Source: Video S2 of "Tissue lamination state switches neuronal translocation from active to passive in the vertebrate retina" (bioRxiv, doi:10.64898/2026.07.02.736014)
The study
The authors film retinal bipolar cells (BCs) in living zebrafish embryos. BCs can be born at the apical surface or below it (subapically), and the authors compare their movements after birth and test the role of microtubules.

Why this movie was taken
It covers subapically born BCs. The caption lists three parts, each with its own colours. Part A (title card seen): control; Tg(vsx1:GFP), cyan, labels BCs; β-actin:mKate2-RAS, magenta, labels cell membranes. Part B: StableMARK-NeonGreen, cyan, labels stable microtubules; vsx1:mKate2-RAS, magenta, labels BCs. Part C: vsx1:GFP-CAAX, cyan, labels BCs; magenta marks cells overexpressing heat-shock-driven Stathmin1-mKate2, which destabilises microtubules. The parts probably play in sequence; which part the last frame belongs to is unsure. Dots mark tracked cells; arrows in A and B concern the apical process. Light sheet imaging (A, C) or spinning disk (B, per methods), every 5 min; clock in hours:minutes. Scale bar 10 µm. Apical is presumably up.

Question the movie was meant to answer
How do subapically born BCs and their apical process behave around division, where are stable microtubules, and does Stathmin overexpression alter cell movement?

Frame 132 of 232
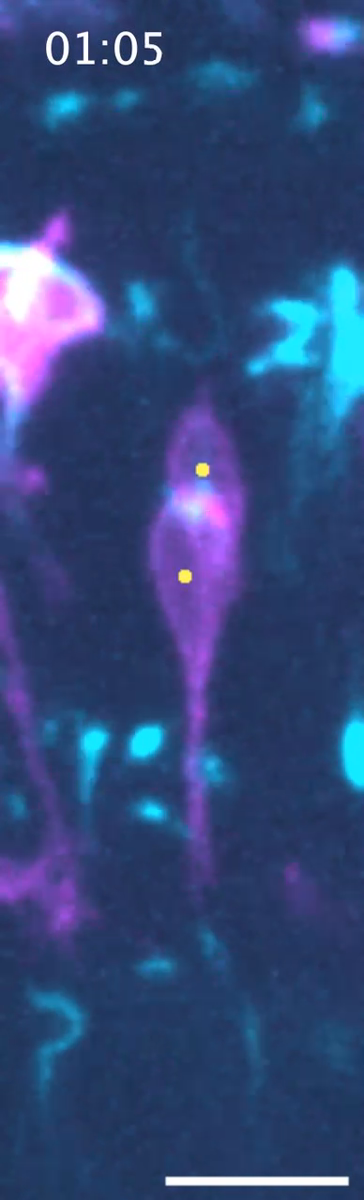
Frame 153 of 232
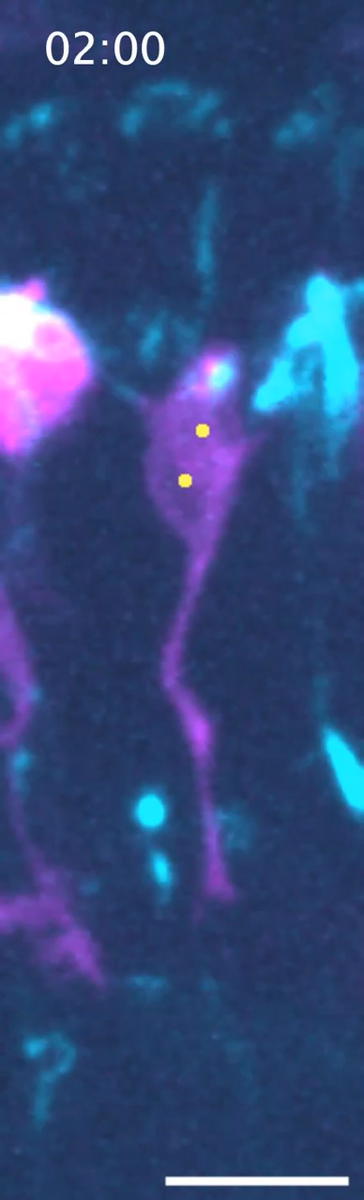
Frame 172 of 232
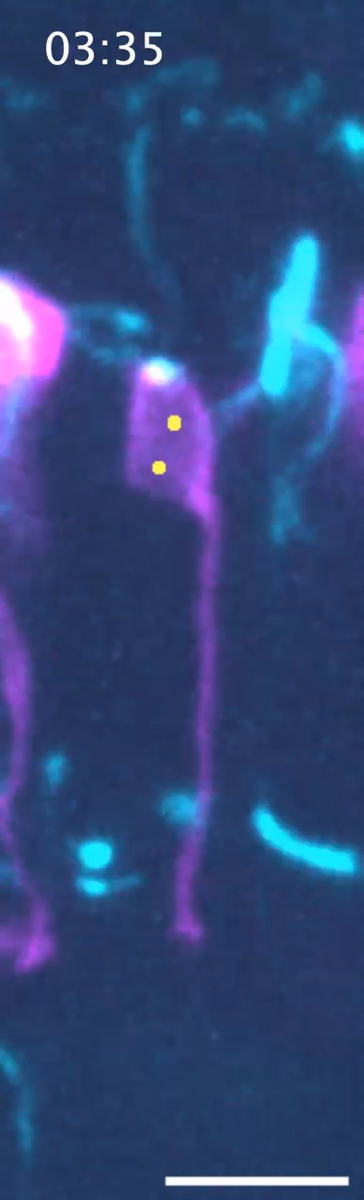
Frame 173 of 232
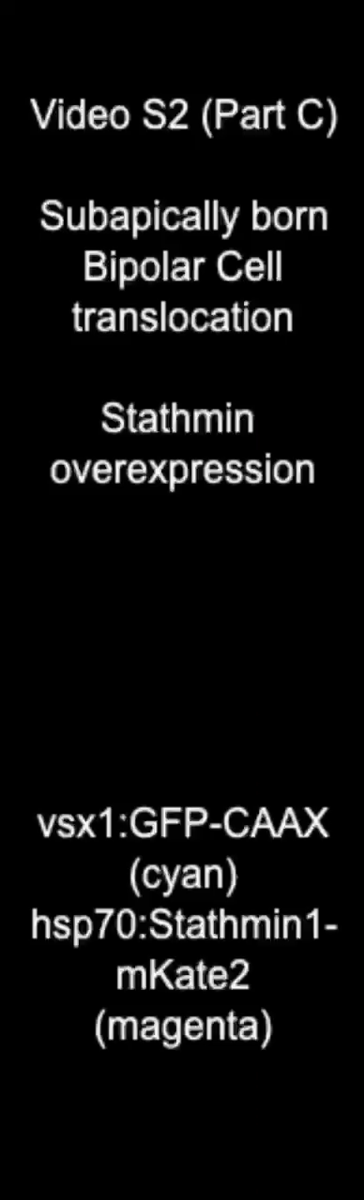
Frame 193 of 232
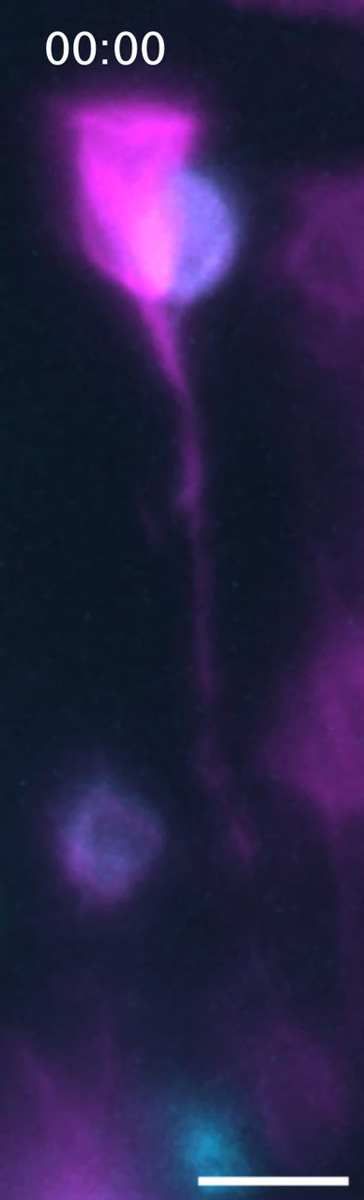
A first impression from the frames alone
Two tracked daughters occupy one cell-sized outline with one StableMARK cap and one basal process. Seen: the pair is clearly elongated and two-lobed at 01:05-01:35. By 02:00-03:35 it compacts to an outline about as large as the single rounded mother, with tracked centres under 3 µm apart. I resolve no membrane between them, and see only one apical StableMARK/vsx1:mKate2-RAS cap and one basal process. Two separate cells should have two centrosomal arrays and a shared membrane boundary. Inference: the sisters may overlap in depth, one may have left the plane, or cytokinesis may have failed or regressed to leave a binucleate cell. The last could be a side effect of a rigor-kinesin probe that stabilises midbody or spindle microtubules. If so, the apparent apical climb of the lower daughter is partly compaction of one cell.

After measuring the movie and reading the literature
Two sister neurons become inseparable on screen
In one film of a dividing fish retinal neuron, the two daughters look like separate lobes for about an hour and then fill an outline the size of one cell; overlap in a flattened image is the likeliest reason, but the film cannot rule out a lost daughter or a failed division.

The tests that would settle this, z-planes after 01:35, a nuclear marker and further StableMARK pairs, cannot be run on the movie. Everything below concerns one pair.

Bipolar cells of the fish retina can arise from precursors dividing below the apical surface. Part B follows one such division with a membrane label and StableMARK, with two dots for the daughters. Are two cells visible at the end?

Seen: the shrinkage is real. The round mother covers about 40 um2, the two-lobed pair 57-63 and the final body 40-46. The dots end 3.3 um apart or less in 13 of 13 frames from 160. One basal process is seen nearly throughout.

The first reading needs two corrections. A boundary scores in 6 of 8 frames at 01:05-01:35 and 5 of 11 afterwards to frame 159, so it is lost late rather than at once. Two StableMARK foci are resolved in 8 of 10 frames between 132 and 150. Fig 3G, without dots, shows both foci and stops at 135 minutes.

Several measurements go against my preferred reading. From frame 160 the boundary score fails in 13 of 13 frames, whereas in the membrane channel of two accepted pairs it succeeds in 39 of 49. Those pairs never come closer than 3.8 um, so the comparison is not matched, but the two daughters of part B are not side by side in the image plane in any way I can detect. At 00:35-01:00 it also fails in 6 of 6 frames, while 2 of 2 scored control pairs show a boundary at their first scored frame, and the body stays a smooth disc to 00:45.

Inferred: sisters overlapping in depth, about 50%. Tracking used projections of 1 um slices, two lobes and two foci lasted long, and the late body looks large for one half-volume daughter if it is round in section. A sister lost from the slab is about 25%, a binucleate cell about 20%. Division along the viewing axis would explain the missing furrow. Cause is untested; StableMARK's authors report proper mitosis at low expression.

Binucleate neurons after failed cytokinesis are known in fly and worm mutants with direct nuclear evidence. This clip establishes no fish case. 

The practical point is modest: after about 02:30 the two dots here cannot be assigned to two visible bodies from the movie alone, so the lower daughter's climb should be checked in the original stack. The paper's conclusion on stable microtubules does not rest on this assignment alone; it also rests on Stathmin overexpression.

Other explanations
1. Failed or regressed cytokinesis, one binucleate cell (about 20%). For: boundary score 0 of 6 at 00:35-01:00, whereas 2 of 2 scored control pairs are positive at their first scored frame (S1C 1.99, S2C 1.54) and part A shows two bodies by eye; shared cap, one process, mother-sized area. Against: boundary in 6 of 8 frames 132-148; division along the viewing axis would hide a furrow; only one dark area late, not two. Nuclei untested.
2. One sister left the projected slab or dimmed, and both dots sit on one cell (about 25%). For: upper-right lobe dims and shrinks at 149-156; one nucleus-like dark area at 168-172; boundary score 0 of 13 late. Against: area x mean signal falls only from about 4,300 (127) to about 3,660 (172), though reporter build-up could hide a loss. 
3. StableMARK causing rival 1 (about 5%, included in it): untested. For: round from first frame to 00:45, longer than in A or C, but clip starts are arbitrary and n = 1. Against: proper mitosis reported in a low-expressing line, with overexpression artefacts acknowledged as a potential limitation.
4. Compression or saturation hides a septum: may add to the late null, does not explain shrinkage (about 5% as the main cause).

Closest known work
Nearest opened for the probe: PMC9998657, the StableMARK paper. Same: probe on spindle, midzone and cytokinetic bridge, and a spindle remnant moving to the bridge after anaphase, an ordinary reading of foci at the sister boundary. Differs: U2OS cells, proper mitosis. 
Nearest opened for binucleate neurons: PMC3510051, fly roughex R8 photoreceptors divide nuclei without cytokinesis, shown in dissociated cells; and PMC13743039, worm lem-3 binucleate syncytia between sisters. Both have mutants and direct nuclear evidence, lacking here. 
Abstract only: PMC5653239 (centrosome retention in delaminating neurons), PMC5249142 (Anillin reporter in late zebrafish retinal divisions). 
Left as new: nothing established. Within a limited search I found no report of binucleate zebrafish bipolar cells.

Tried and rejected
Boundary score as proof of cell number: it misses 10 of 49 frames of accepted pairs in the membrane channel, and is uncalibrated below 3.8 um. My first report quoted control lows of 0.74 from the Stathmin channel, which is not a membrane label; that made the late null look weaker than it is, and is corrected here. Automatic foci counts late: contaminated by neighbours. Solidity as furrow test: the first post-division S1C frame is also smooth (0.975), only elongation differs (1.57 v 1.19). Frame 163 area: segmentation leak, excluded. Total signal: not conserved in a projection with a changing reporter. Close-spacing calibration from part A or S3: not run.

